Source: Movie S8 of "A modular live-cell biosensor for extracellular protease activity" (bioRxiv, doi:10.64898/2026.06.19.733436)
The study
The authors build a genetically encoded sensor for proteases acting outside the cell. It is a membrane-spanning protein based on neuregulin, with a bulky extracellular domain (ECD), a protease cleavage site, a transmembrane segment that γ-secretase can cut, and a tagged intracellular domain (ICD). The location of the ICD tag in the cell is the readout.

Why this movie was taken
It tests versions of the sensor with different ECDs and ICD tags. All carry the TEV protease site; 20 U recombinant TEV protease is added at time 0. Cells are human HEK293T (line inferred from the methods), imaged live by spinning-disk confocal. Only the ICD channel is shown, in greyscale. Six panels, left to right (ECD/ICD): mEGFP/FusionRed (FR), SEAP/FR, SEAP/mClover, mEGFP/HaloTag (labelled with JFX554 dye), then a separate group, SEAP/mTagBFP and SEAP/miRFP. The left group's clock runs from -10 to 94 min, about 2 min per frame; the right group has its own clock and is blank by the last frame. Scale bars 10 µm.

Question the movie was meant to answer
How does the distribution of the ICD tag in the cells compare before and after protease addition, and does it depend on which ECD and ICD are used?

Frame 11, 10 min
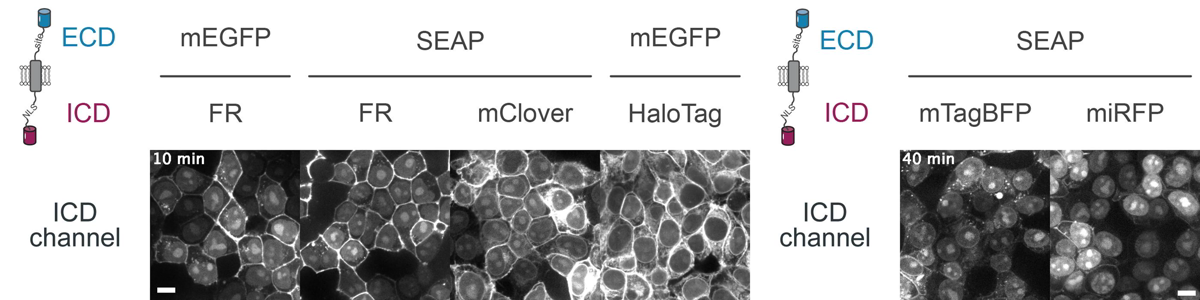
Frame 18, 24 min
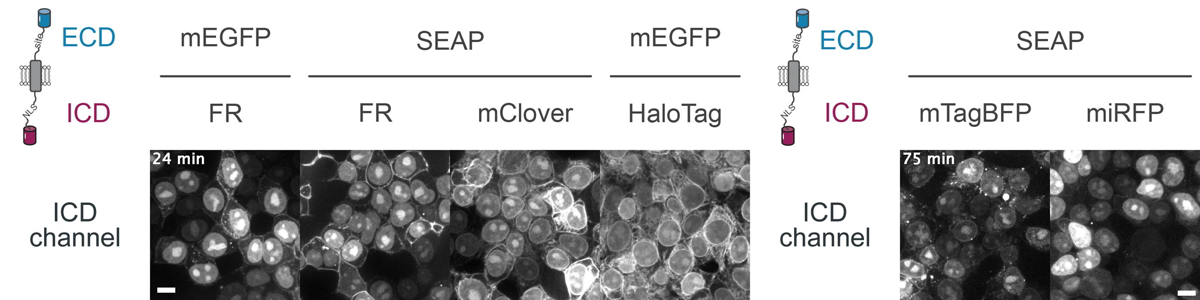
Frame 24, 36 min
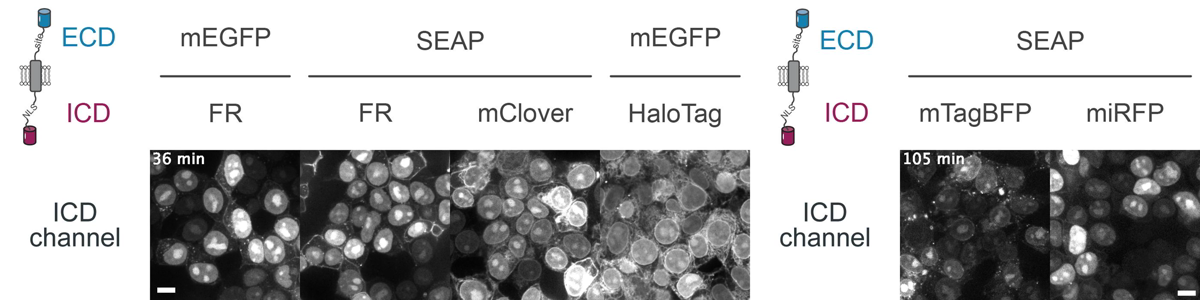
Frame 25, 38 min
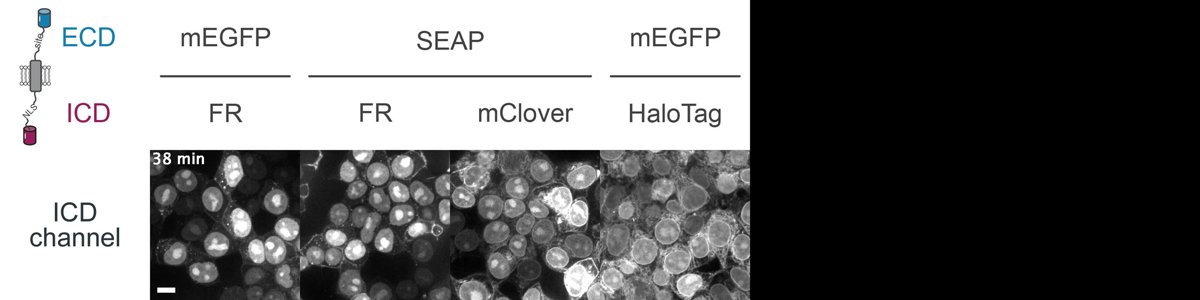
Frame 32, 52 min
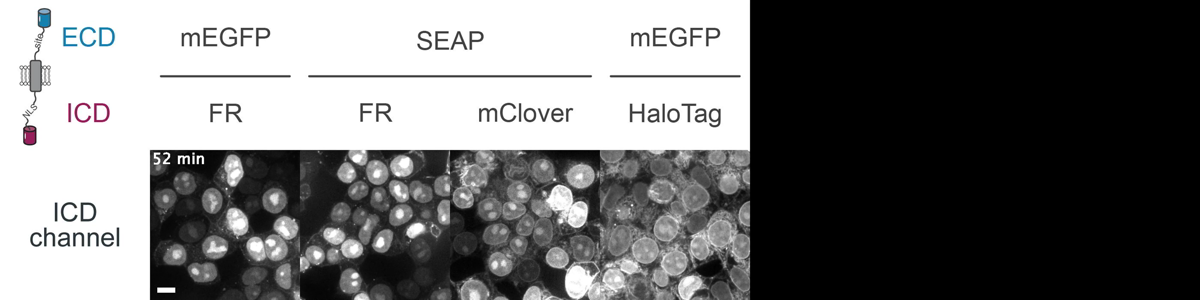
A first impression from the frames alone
High expressers keep an outline and keep filling long after neighbours plateau, suggesting a saturable cleavage step. Seen: the lower-edge cell retains an outline through most of the recording while its nucleus goes on brightening to the display limit; lower expressers nearby clear sooner. All share the same bath of TEV. Inference: endogenous γ-secretase, or local TEV, may be rate-limiting at high sensor density, so released ICD would not scale linearly with protease activity. Continued secretion of new sensor to the surface is an equally plausible source.

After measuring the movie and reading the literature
Bright sensor cells respond more slowly to protease
In one field of a protease-sensor movie, cells that start with more sensor take longer to move its tag into the nucleus, but the trend is missing from half of the related panels, and none of the causes tested, including swamping of the cell's own second cutting enzyme, is supported by the two-colour movies.

No movie shows the outer domain in the SEAP-Clover line, so the cause of what follows is untested there.

The sensor works in two cuts. Added TEV removes the bulky outer domain; the cell's γ-secretase then frees the tag, which enters the nucleus. The first reader saw that the brightest mClover cells keep an outline and go on filling their nuclei after neighbours stop, and suggested a saturable step.

The timing difference is real in this field. Among 18 tracked nuclei, 7 were still rising between 30 and 60 min, including all 6 brightest; the other 11 were falling. Six ordinary cells reach half-rise at 14-18 min, the bright upper pair at 28-32 min. Peak brightness is a partly circular predictor, so I used membrane brightness before protease: it still correlates with half-rise time (rho 0.65, n=18; 0.76 in 12 cleaner cells). There are exceptions, and time of peak is not significant in the 12.

The outline is weaker evidence. The lower-edge cell is at the display limit until about 28 min and falls to 102 by 94 min, so it keeps at most 40%, near the field average in Fig. S6. A brighter outline losing the same fraction would also stay visible longer.

The trend is not general. Starting brightness predicts half-rise in two of the five other panels, mEGFP/FR and SEAP/iRFP, but not in SEAP/FR, BFP or Halo. Half-rise shows no significant trend in Movies S5, S6 or S7.

Is γ-secretase swamped? If so, bright membranes should lose the outer domain and keep the tag. Inhibitor-treated cells show this; untreated bright contacts do not lag significantly more, although S7 leans that way (p=0.055) and bright S5 contacts lose the tag later at two doses. In one bright S7 cell both outlines fade together. The authors report the two half-lives within about 1 min. This argues against saturation in the mEGFP/FR sensor only.

I first favoured supply from an internal pool. The test went against it: in S5 and S6 internal outer domain does not predict slow filling, and the pool does not shrink between 30 and 60 min; surface recovery after washout is slow (Fig. S5). A slower TEV step in crowded cells is now slightly ahead at about 30%, itself with mixed evidence.

The closest paper opened, PMC7235286, found no positive link between sensor expression and a γ-secretase readout at steady state. What remains new is a modest, single-field delay linked to expression, which the source plots only as field means.

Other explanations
1. Continued delivery from an internal pool (about 25%, lowered after a test). For: several late fillers (LR, P1/P2, LL, c8) have perinuclear signal before TEV; residual ECD rises with brightness in S5 20 U (0.64), S5 10 U (0.48), S6 (0.44), not in S7 (0.22) or S5 5 U (0.08). Against: internal ECD does not predict half-rise or late slope (S6 n=23: -0.07, -0.08; S5 n=24: 0.08, 0.12); the pool does not shrink from 30 to 60 min (ratio 0.95, 1.04); cells whose pool falls more do not fill more (0.48, p=0.02, and 0.40, p=0.051: opposite sign to prediction); in Clover, perinuclear excess adds nothing beyond membrane (partial -0.36, n=16). Surface mEGFP recovers slowly after washout, half-life 252 min (Fig. S5).
2. γ-secretase saturation (about 15%). For: graded slowing; saturable in vitro. Against: ICD loss does not lag ECD loss more in bright contacts (lag rho S6 -0.09, n=13; S5 20 U -0.29, n=7; 10 U -0.57, n=9; 5 U -0.02, n=7). S7 0.46 (p=0.055, n=18) leans towards it, but through faster ECD loss. FR half-loss does rise with start in S5 20 U (0.93, p=0.003, n=7) and 5 U (0.81, p=0.03, n=7), with no lag behind ECD. DAPT/CompE controls (n=5, 13) register a block: ICD never reaches half-loss. Contact measure is rough: ECD often appears slower than ICD, because internal mEGFP contaminates it.
3. Optical/display effects (about 15%): clipping, haze, focus.
4. Nuclear import, cell health or chance in one field (about 15%): untested.

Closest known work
Nearest opened: PMC7235286, γ-secretase FRET sensor in live cells; finds no positive correlation of readout with sensor expression, and heterogeneity among neurons. Same: per-cell check of expression dependence. Different: steady-state C99 ratio, not timing after a shedding pulse.
PMC3316526 (opened): purified γ-secretase shows Michaelis-Menten saturation with C99; authors state it is far below saturation in cells. Same: saturability. Different: in vitro, APP.
Only abstract openings seen: PMC8228125, PMC11449482.
Left as new: an expression-linked delay in nuclear filling after a synchronous TEV pulse, in 18 cells of one field, cause unknown.

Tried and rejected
Clipping as cause of late plateau: rejected; unclipped mid cells show the gradient and clipping shortens half-rise. Haze: only dimmest cells. Peak brightness as predictor: replaced by pre-TEV brightness because partly circular. Internal supply, my first preference: tested and not supported in S5/S6. Junction half-loss in S8: no consistent sign (mEGFP/FR 0.35, SEAP/FR -0.48, Clover 0.56, iRFP 0.28, all n.s.; BFP -0.64, p=0.036, opposite to the idea; Halo too few). Hand windows on other free edges failed because nuclei moved in. Literature searches gave no direct match.

